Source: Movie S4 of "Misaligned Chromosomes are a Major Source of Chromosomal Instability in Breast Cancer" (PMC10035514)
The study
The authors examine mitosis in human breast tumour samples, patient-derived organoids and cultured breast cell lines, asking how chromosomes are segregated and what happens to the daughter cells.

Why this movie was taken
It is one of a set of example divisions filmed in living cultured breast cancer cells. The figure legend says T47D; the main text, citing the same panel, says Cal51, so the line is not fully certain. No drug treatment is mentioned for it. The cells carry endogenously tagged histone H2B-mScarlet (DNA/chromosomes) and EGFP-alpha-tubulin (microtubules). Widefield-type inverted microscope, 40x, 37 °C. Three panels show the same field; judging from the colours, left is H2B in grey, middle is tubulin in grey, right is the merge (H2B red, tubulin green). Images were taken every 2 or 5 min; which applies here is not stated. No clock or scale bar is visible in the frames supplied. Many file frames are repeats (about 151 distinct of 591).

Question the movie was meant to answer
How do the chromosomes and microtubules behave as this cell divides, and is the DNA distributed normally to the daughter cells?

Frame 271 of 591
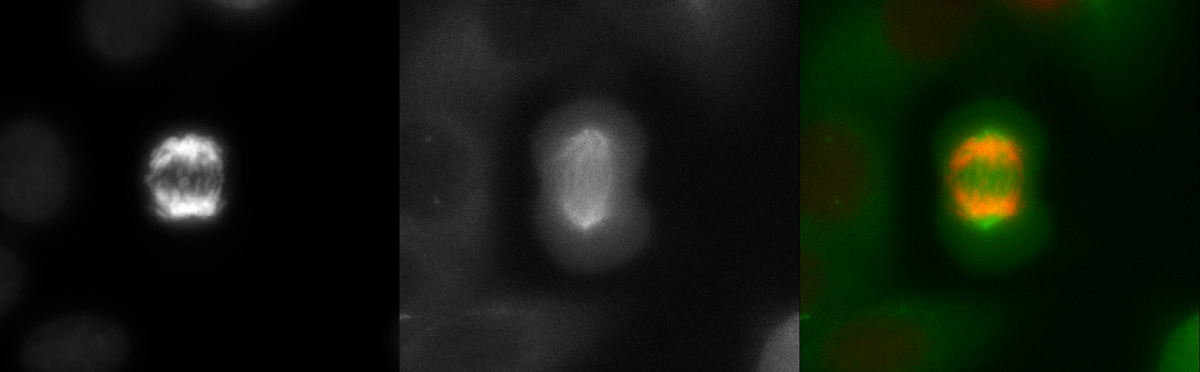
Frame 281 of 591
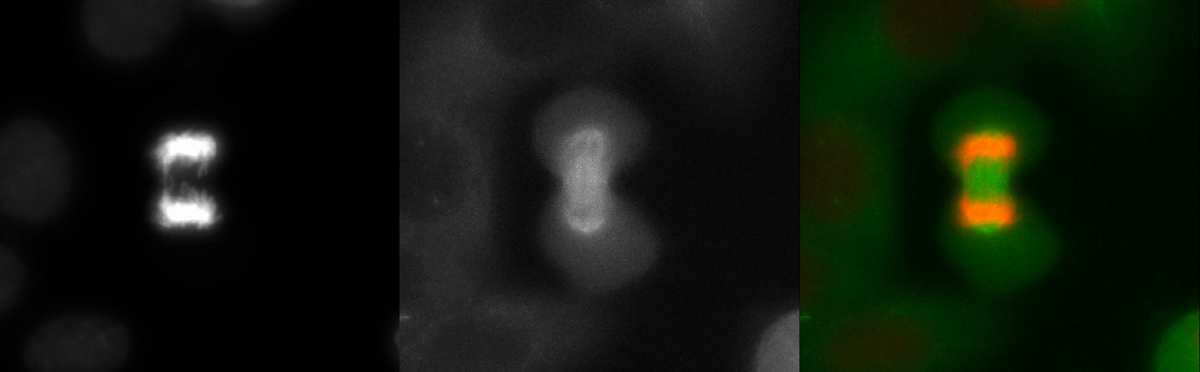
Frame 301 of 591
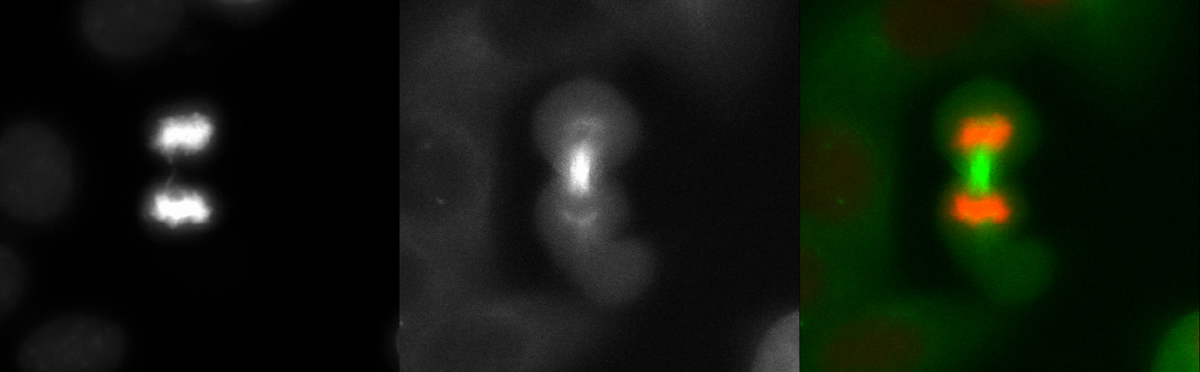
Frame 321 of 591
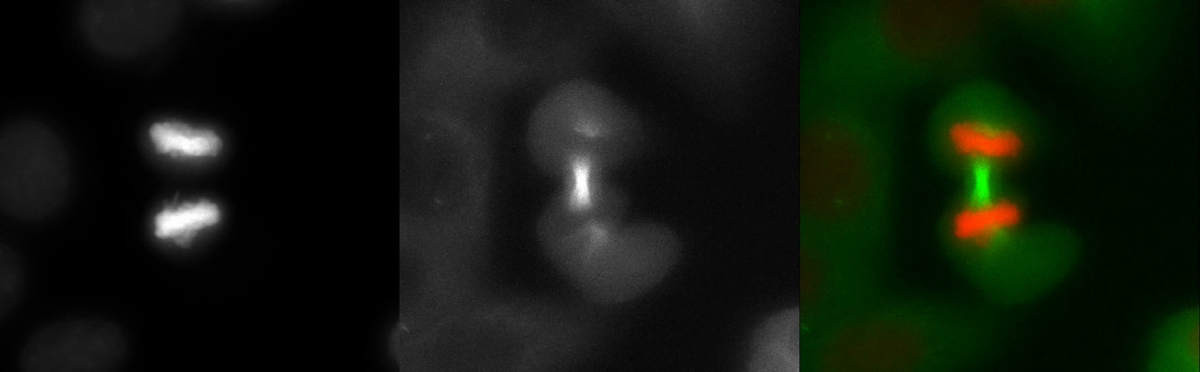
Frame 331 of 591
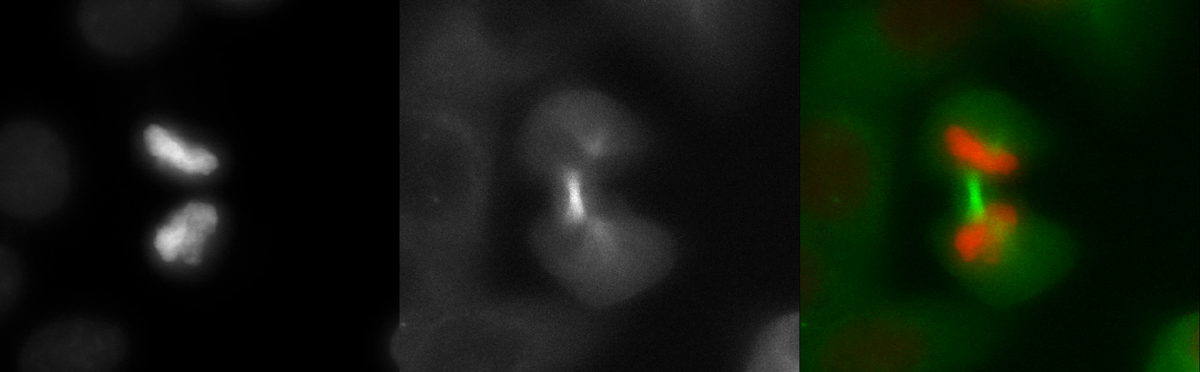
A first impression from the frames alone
A single chromatin link at the spindle edge outlasts the other anaphase strands, kinks in the furrow, then parts. Frames: most H2B strands between the sets draw in by 281-301, but one edge link persists as a faint kinked thread at 301. By 321 it has lost continuity and a stub points out of the lower set. Inference: a fused or entangled chromatin bridge, a stretched merotelic chromosome, or two long arms touching at their tips. The edge it occupies is also the side on which the spindle was bent at 102-131, where merotely might be favoured; that link is a guess, because the spindle may have rotated. It matters because both main nuclei end up looking normal, so a count of lagging chromosomes or micronuclei would probably miss this event.

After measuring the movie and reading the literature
Published chromosome bridge thins, parts during cell division
In one filmed breast cancer cell, a single thread of DNA still joins the two separating chromosome sets after the other strands have let go, then thins and comes apart about 6-8 minutes into their separation; it is the very bridge the authors filmed the cell to show, although the parts of the paper read here do not describe how it ends.

This is one link in one cell. Cause cannot be tested: there are no centromere, telomere or repair markers, no z-stack, and about two minutes between images.

As the chromosome sets separate, several strands cross the gap. By 281 most are short arms drawing into one set or the other, with one thread and a faint loop spanning the left edge. At 291 a single thread joins the sets. The first reader's observation holds with one correction. The thread is evenly bright along the gap at 291, bent and three- to four-fold thinner in its middle at 301, and interrupted at 311 with a stub on each set. Parting falls between 301 and 311, not at 321. Stubs stay sharp, total histone signal is steady and the thread is well below saturation, so focus, bleaching and display limits are poor explanations.

None of the three other movies shows a link persisting like this: nothing in the normal division, clumps and brief strands in the misaligned one, beads in the lagging one. The lagging movie does show an edge strand at an equally early stage, which soon lets go, so only persistence sets this cell apart. The automatic path test also missed visible strands in the misaligned movie, so that comparison rests partly on eye.

The thread's brightness per length is that of one to two trailing arms, roughly half a percent of visible chromatin. I narrowly favour linked sister arms, released or broken at the thinnest point. Two arms overlapping at their tips is nearly as likely: the lower remnant tapers, and the sets moved apart only half a pixel as contact was lost. A fused chromosome is less likely, because such bridges seldom break in anaphase (PMC4718638). Merotely and the bent-spindle idea have no support here and were not testable.

The event was not overlooked. The movie is titled 'Chromosome bridge' and Figure 5D marks this thread with arrowheads and insets. The authors count bridges as a class and report that in Cal51 cells they typically produce micronuclei. I did not find the kink, parting or stubs in the figures and passages I opened.

A faint speck sits beside the lower nucleus at 361-381, clear only at 381, and is not detected later. It may be a transient bud or micronucleus, or a particle leaving focus; it is not seen at 331-351, so continuity with the stub is not shown. Buds and micronuclei after bridges are already described in live HeLa cells (PMC2851613).

Conclusion: a real bridge, already published as such; only its ending, seen once, is added.

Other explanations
1. Two long trailing arms touching or overlapping at their tips, then drawing in. For: arms taper from both sides on this edge at 271-281; the lower stub tapers (12, 36, 92, 116, 132, 158, 170 from tip to base at 311); separation 74.7 to 75.2 px at parting; S3 shows a similar edge strand that lets go early. Against: no dip at a junction at 291. Probability 0.35. 
2. Dicentric or fused chromosome snapping. For: thinning, then a gap with stubs. Against: few such bridges break in anaphase (PMC4718638); hardly any added separation at parting. Probability 0.1. 
3. Stretched merotelic chromosome. Against: no denser body in the gap. The early bent-spindle side was not tested. Probability 0.05. 
4. Focus shift, saturation or repeated frames. Against: stubs stay sharp at 311; the change falls on a genuine new image; the thread is far below saturation. Probability 0.05. Histone-poor DNA could still span the gap unseen, which would make the parting only of H2B signal.

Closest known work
PMC10035514 (source; opened): the same bridge in the same cell; its ending is not followed in the parts read. 
PMC4718638 (opened passages), nearest on fate: bridges in vHMEC, PtK1 and HeLa; few break in anaphase and many persist to early G1. Here one bridge parts in late anaphase, which fits that minority. 
PMC2851613 (opened passages), nearest in method: HeLa H2B-GFP time-lapse under hydroxyurea; bridges resolve and give buds or micronuclei. 
PMC5813243 (opened passages): intertwined sister arms with bridge-like structures in 53BP1-deficient cells; a candidate mechanism, untested here. 
PMC10435969, PMC7405647, PMC8218814 (search openings only): telomere tethers in crane-fly spermatocytes. PMC8565832, PMC7276528 (search openings only): PICH and topoisomerase II. 
Left as new: only the timing and form of one bridge's ending in one cell.

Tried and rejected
Repeated-frame splice as cause of parting. Bleaching: total H2B signal steady at 1.454-1.476 million for 271-341. Best-path contrast as sole test: drops near set edges even at 291 (4.2 at row 192) and misses visible strands in S2, so row profiles and eye were used too. Whole-gap speck search found nuclear-edge noise in most images; a restricted search was used. Micrometre calibration was dropped because the bar is on another row. DNA imbalance between daughters was not measured.

